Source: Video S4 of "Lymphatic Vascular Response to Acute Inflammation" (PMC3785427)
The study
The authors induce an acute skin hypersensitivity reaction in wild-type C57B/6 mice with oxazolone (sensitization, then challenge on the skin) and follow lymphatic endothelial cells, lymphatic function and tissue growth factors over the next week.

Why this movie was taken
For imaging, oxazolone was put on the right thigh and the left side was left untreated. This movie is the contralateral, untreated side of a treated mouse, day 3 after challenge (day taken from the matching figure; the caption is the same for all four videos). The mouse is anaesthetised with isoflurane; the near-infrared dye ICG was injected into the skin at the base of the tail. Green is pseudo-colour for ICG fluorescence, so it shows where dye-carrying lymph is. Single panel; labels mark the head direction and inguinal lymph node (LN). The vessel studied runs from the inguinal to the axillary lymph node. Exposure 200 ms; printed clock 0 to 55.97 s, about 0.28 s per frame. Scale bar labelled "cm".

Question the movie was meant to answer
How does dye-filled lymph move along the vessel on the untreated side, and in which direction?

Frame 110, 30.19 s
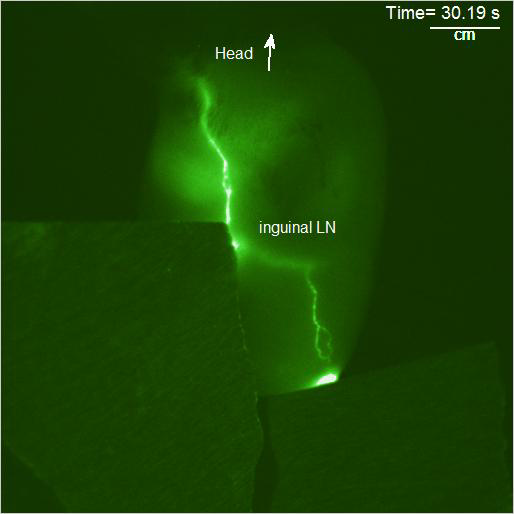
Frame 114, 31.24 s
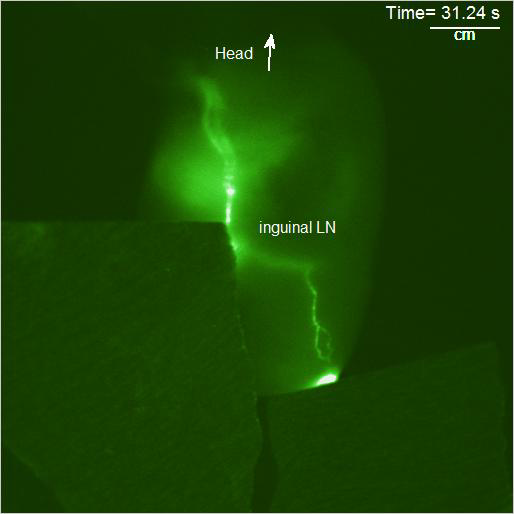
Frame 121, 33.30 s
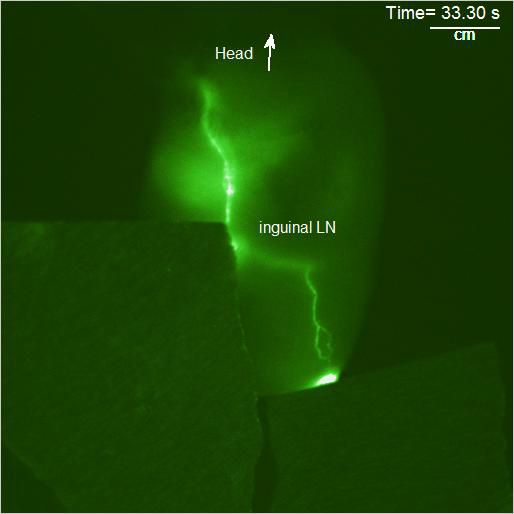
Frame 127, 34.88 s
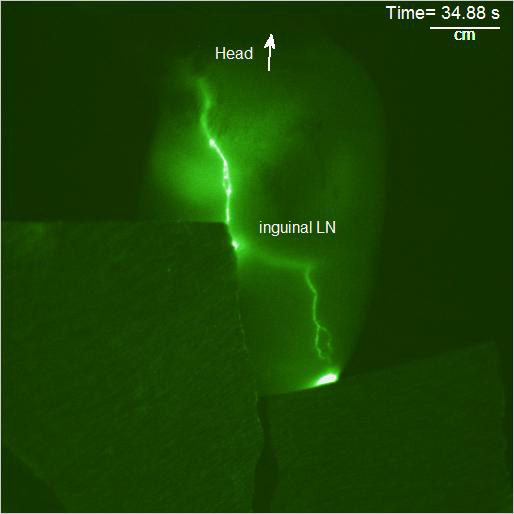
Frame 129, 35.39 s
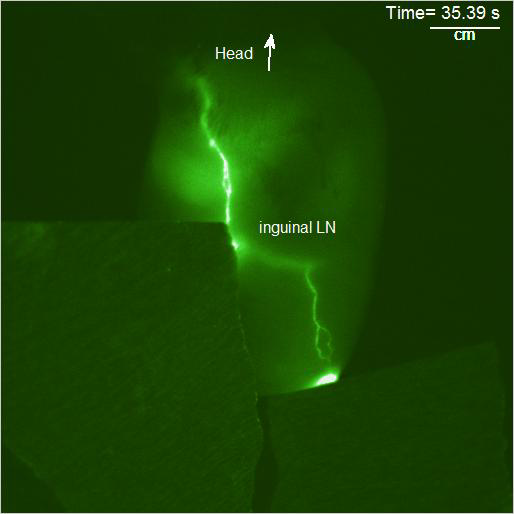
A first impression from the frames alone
One downstream contraction runs tailward and appears to carry lymph back toward the node. Seen: after the breath at 33.30 s clears, the axillary end dims first (about 33.8 s), then the curved stretch (after 34.4 s), then the far oblique stretch (finished by about 36.5 s). The oblique stretch gains dye first, then the split segment, and no axillary flare occurs. The loss starts while the chest is quiet, so a breath does not explain it. Known: contraction waves in lymphatic muscle can conduct against flow, but competent valves should still send lymph forward. Inference: lymph itself moved back, within a long valve-free lymphangion spanning the oblique and curved stretches or past a leaky valve. This is the untreated side of a sensitised, challenged and anaesthetised mouse, so a systemic effect of inflammation or an isoflurane effect is possible. Refilling of the split segment from the node side overlaps the gain, so the returned volume is unknown.

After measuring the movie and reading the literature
One lymph-vessel contraction ran backward, toward the inguinal node
On the untreated side of an inflamed mouse, one of six pumping waves in the upper part of a lymph vessel started at the armpit end and ran backward, probably nudging some dye back toward the groin node; the paper says such reflux was absent there, but its pre-treatment movie shows a similar wave.

No tracer exists in this movie, so whether lymph itself reversed cannot be settled. The dye-balance test came out neutral: a forward beat gives nearly the same upper loss and lower gain. What follows keeps wave and lymph apart.

Collecting lymph vessels pump by waves of contraction, and a dye-filled vessel darkens where it squeezes. In the upper stretch of this vessel I counted six emptying waves. Four run clearly headward, one starts mid-vessel and is unclear overall, and one, at frames 123-133, runs tailward: +0.078 frames per pixel [0.033, 0.100], with breath frames and their neighbours masked. The axillary end empties first (frame 123), then the curve (126-127), then the oblique stretch (129-130; partly interpolated across a breath). The same order appears in breath-free frames 122-127. No axillary flare occurs. The observation is confirmed.

Evidence that lymph moved tailward is partial. Rows 144-162 peak later than the rows above them, and afterwards the axillary end refills from the head side, which happens in this wave only, 1 of 6. Against it, the lower gain is no faster than ordinary refills, its order is not distinctive, and rows 144-150 gain only modestly.

The best explanation is a contraction that began downstream. Start points differ between beats: near row 148, near rows 128-134, and at or beyond row 88. That a pacemaker shifted, and why, is untested.

The paper says reflux was not observed on untreated sides, citing this movie. Its plot stops at 20 s (Fig. 5D); the event is at about 34-37 s. Fig. 4 shows only still architecture, and Fig. S2 has no contralateral plot. The wave contradicts the statement only as far as 'reflux' means a tailward moving dye peak, which is how Fig. S2 uses it. Inflammation is not shown to be the cause: the pre-treatment movie S1 has 1 tailward cycle of 8, similar to 1 of 6 here, while the treated side S2 has 4 of 6 in its lower part; S3 is mostly unclear, 1 of 6. With one movie per condition, rates cannot be compared.

The kind is known. Mouse popliteal contractions in vivo start downstream 93% of the time, rat mesenteric vessels conduct both ways, and transient backflow was seen in 5 of 37 pulsatile hindlimb records. What remains new is this case in the inguinal-axillary vessel. Next: longer raw recordings before treatment and on both sides, counting start sites, with labelled valves and a bleached lymph front.

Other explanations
1. Backward contraction wave with net forward lymph. For: valves unseen; node-side refill overlaps. Against: no flare, later crest lower down, head-side refill in this wave alone (1 of 6). About 25%.

2. Breathing or defocus. Against: order is present in breath-free frames 122-127 and survives masking of neighbours. Under 3%.

3. Node-side refill explains the lower gain. For: equal rate in other cycles, order not distinctive, same balance in a forward beat. Likely explains most gain below row 160; does not explain the loss order above.

4. Systemic effect of oxazolone on the contralateral side. For: S2 on the treated side has 4 of 6 tailward. Against: S1 before treatment has 1 of 8, much like S4's 1 of 6. One movie per condition. About 15%.

5. Isoflurane or raised axillary outflow pressure: untested; all movies share the anaesthetic.

6. Display colour nonlinearity. It changes amounts (green alone -13.6k/+9.3k), not the sign of the slope.

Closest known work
Nearest: PMC7600536 (opened): control C57BL/6J popliteal vessels in vivo, contractions start downstream in 92.6 +/- 4.0%; ex vivo waves run at 7-8 mm/s. Same: downstream start, tailward wave, similar speed. Differs: afferent popliteal vessel, wall diameter, ketamine/xylazine; no claim on lymph reversal in the passages read.

PMC12148206 (opened): rat mesenteric vessels conduct both ways, biased to retrograde at equal pressures; cites 50:50 in vivo in rat. Differs: ex vivo, wave only.

PMC4932526 (opened): Doppler OCT, mouse hindlimb; 5 of 37 pulsatile records had transient backflow. Same: brief backflow of lymph itself. Differs: other vessel, not tied to wave direction.

PMC4785392 (opened by keyword): same flank vessel, NIR dye and Prox1-GFP valves; passages read mention no backward wave.

PMC3785427 (source): reflux on the treated side only.

PMC5147819 and PMC4050031 (opened by keyword): nothing relevant found.

Left as new: only the case, a backward wave in the intact-skin inguinal-axillary vessel, in two movies (S1, S4) the paper describes as forward only.

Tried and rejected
Dye balance as proof of backflow: rejected, a forward beat gives a similar balance. Half-rise order in the split segment: not distinctive. Rate of lower gain: ordinary. Total signal at rows 62-80: not discriminating (+1.8k against +2.1k), though its timing is. Plain bootstrap intervals: too narrow, replaced by block bootstrap; F became unclear, as did S1 frames 32-56. S2 over rows 116-190 gave headward slopes in 6 of 6 windows because two out-of-phase segments were mixed; rows 148-190 were used, a choice made after seeing the plot. S3: 5 of 6 unclear. First breath detection in S1-S3 failed and was redone.

